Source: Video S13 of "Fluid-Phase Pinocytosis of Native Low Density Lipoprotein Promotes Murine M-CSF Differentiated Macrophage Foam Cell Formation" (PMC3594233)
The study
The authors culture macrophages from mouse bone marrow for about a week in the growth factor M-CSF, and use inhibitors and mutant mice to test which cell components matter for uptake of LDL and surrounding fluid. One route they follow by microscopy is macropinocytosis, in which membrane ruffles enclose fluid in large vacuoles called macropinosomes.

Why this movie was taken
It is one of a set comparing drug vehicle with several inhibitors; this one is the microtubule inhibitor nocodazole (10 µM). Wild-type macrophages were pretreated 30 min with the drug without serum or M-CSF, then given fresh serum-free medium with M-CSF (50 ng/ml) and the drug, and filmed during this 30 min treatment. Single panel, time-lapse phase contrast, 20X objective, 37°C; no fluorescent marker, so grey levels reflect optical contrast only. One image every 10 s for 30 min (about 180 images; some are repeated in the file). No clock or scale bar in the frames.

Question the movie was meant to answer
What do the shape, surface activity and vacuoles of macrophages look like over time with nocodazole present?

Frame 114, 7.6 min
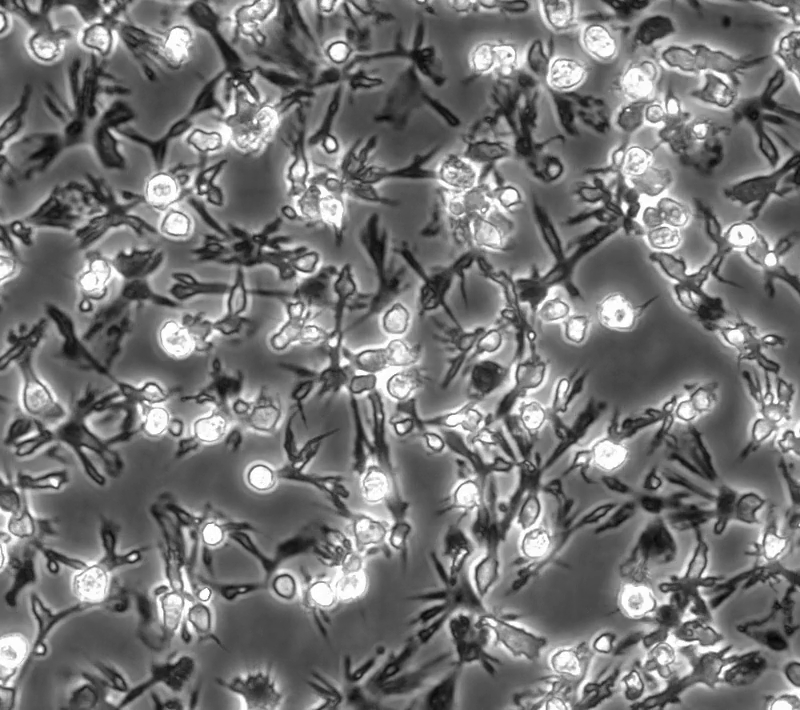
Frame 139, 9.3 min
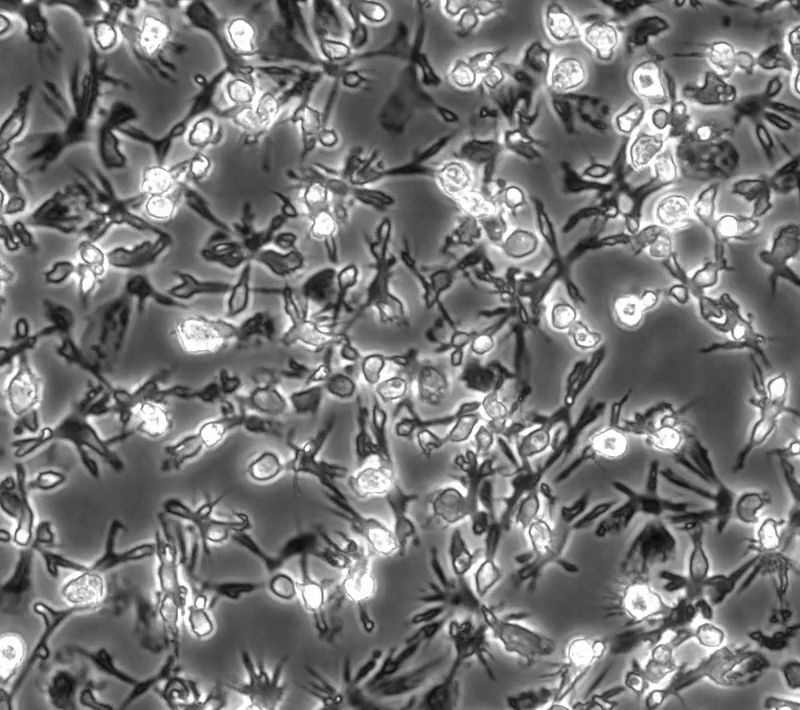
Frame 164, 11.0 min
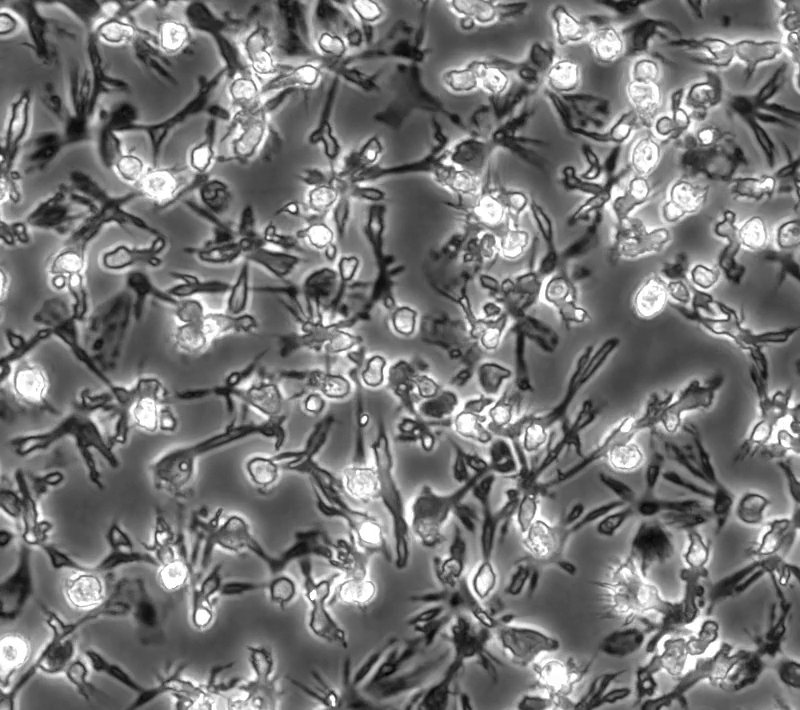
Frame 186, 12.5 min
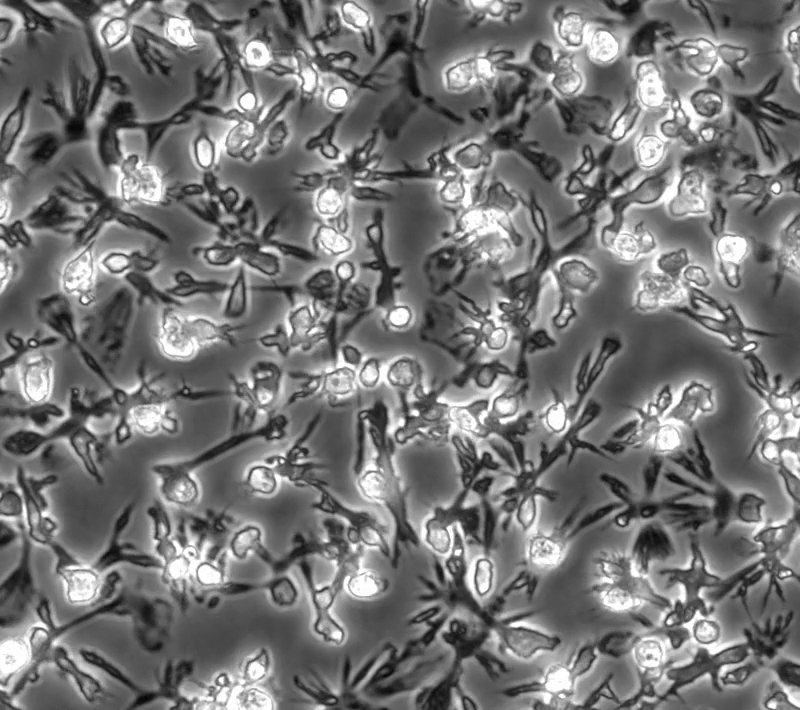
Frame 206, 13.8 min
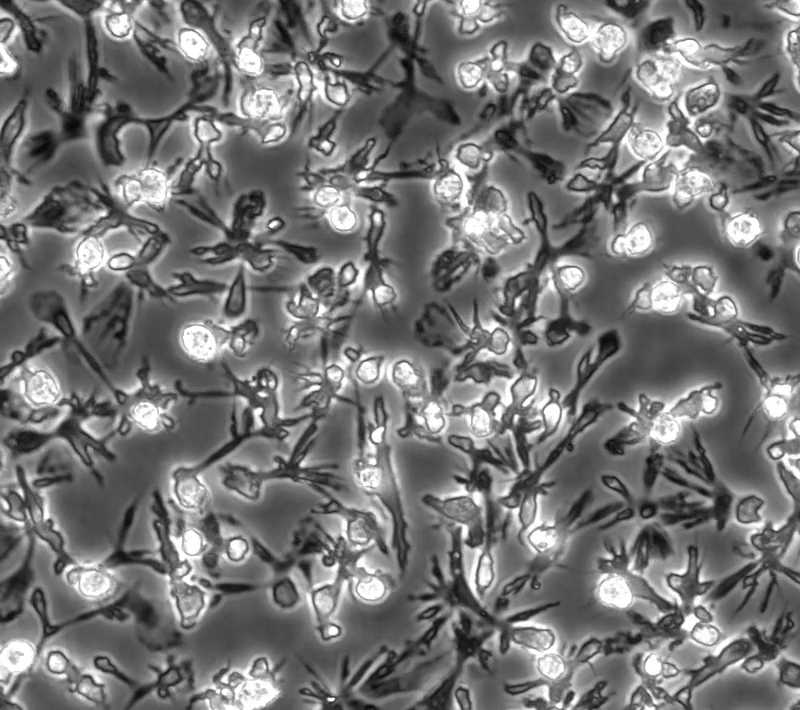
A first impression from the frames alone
Star hubs have long-lived arms around a very small centre and may be rosettes of several cells. Frames: both hubs keep radial, petal-like arms for many minutes, and the right one shows a tiny round centre with some arms apparently separated from it. No thick nucleus-sized body is evident at the centre. My notes treated stars as single cells. Inference: they could be several spindle-shaped cells converging on one attachment point, a single cell with its nucleus displaced into an arm, or an anucleate adherent remnant. Each reading changes what the persistent arms mean.

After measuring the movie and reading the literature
Star-shaped arms outlast changes in their hub
In a culture of macrophages given a microtubule drug, one star-shaped figure kept six arms in nearly the same directions for about 15 minutes while its small centre changed from flat to bead-like, but without a nuclear or membrane stain nobody can tell whether it is one cell, several cells or a fragment.

The question cannot be settled from this movie: it needs nuclei and membrane continuity, and neither is labelled. What can be said concerns one tracked star and one star judged by eye.

The right-hand star in the nocodazole culture keeps its arms. In 16 fits over about 15 minutes, five arm sectors are occupied 16 of 16 times and the sixth 15 of 16. The hub moves about 13 pixels against about 1 for the stage, so drift does not make the pattern. Against this, a general persistence measure never exceeds the 90th percentile of random places and falls below their median at 15-20 minutes. Long-lived structure is not shown to be special to stars.

The very small round centre is a late state. At most early frames the hub is a dark flat patch; by frame 284 it is a bead about 13 pixels across with a bright centre, which then dims.

The apparent separation of arms from hub also changes. Four of six arms have a dark path to the hub at frame 151, five at 181-209, one at 374 and three at 434. Some gaps widen as the hub brightens, but three arms are still joined at its brightest and two gaps are widest later. Halo alone does not explain this; thin necks or real separation remain possible. The fan has essentially no dark link.

The narrow arms, about 8 pixels wide by eye, are slim beside the 24-25 pixel median body in the cytochalasin D movie, a rough guide. I infer that they are processes, not whole cells, and favour mainly one cell at about 50% for this star. Several cells (30%) and an anucleate fragment (15%) stay open. The lower hub is an extended junction with two body-sized lobes in 14 of 14 frames, where several cells meeting is slightly favoured.

No small-hubbed star was seen by eye in 0 of 5 other movies, four frames each; arm-bearing cells in cytochalasin D have large bodies. The automatic detector could not confirm the absence, and there is no second nocodazole movie. The cause is untested.

The paper says nocodazole makes the cells 'narrow'; Figs 1, 4 and 7 show no nocodazole cells. The nearest opened paper reports poorly retracted protrusions and fragmentation of dendritic cells in nocodazole. What is left as new is small: one star keeping its arms through a change of hub shape.

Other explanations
Rosette of several cells: about 30% for the right star, about 55% for the lower hub (1 hub). For: separate fan and shared neighbouring hub; at the lower hub two body-sized lobes in 14 of 14 frames. Against, right star: narrow arms are unlikely to hold nuclei; no whole cells were seen assembling in the crops, though the left arms changed before 5 min.

Nucleus displaced into an arm or neighbouring body: part of the favoured reading. For: a lobe joined by a tapered stalk at the lower hub in several frames between 220 and 420. Against: no nucleus seen in any right-star arm.

Anucleate adherent fragment: about 15%. For: no nucleus-sized body at the hub; fragments under nocodazole are known in dendritic cells. Arms keep changing, which does not exclude a motile fragment.

Artefact of halo, drift or repeated frames: about 5%. Halo exaggerates gaps; drift and repeats do not explain the hub's motion and change.

Lower magnification, making the hub a small nucleus: not excluded, as S13 has no scale bar. The 90th-percentile bright body is 33-39 px in S13 and 37 px in cytochalasin D, which argues against it.

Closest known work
Nearest: PMC7265309 (opened, passages). Dendritic cells in nocodazole have uncoordinated protrusions, defective retraction and raised RhoA activity, and can rupture into motile pieces. Same: related leukocyte, drug, several competing processes. Different: migration in channels and gels; no flat star with a small hub in the passages read.

PMC9866147 (opened, passages): nocodazole plus serum-MAF macrophages have distorted shapes, fewer but long ruffles and an elephant-nose-like protrusion. Same: macrophages and drug. Different: no radial star in the passages read.

PMC3594233 (source, passages opened): macrophages 'narrow'.

PMC2705188, PMC4272306 (not opened; abstracts): microtubule loss raises RhoA contractility and enlarges adhesions; general mechanism.

PMC4847871 (not opened; abstract): cytochalasin B gives fibroblasts 5-10 finger-like protrusions; other drug and cell.

Left as new: one tracked star whose arms keep their directions while a small hub goes from flat to bead-like.

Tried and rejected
Angular autocorrelation did not single out the star. The spoke score found the lower hub (0.10-0.17, above the 99th percentile) but the right star only weakly (0.07-0.11, below the 99th percentile at frames 104 and 446), and control maxima were similar (up to 0.21 in S14), so it is no evidence of absence. Threshold components merged with neighbours. The first hub tracker jumped near 5 min. Bright-body sizes mix lobes with cells. A simple account in which halo from the rising hub makes every gap fails on timing.

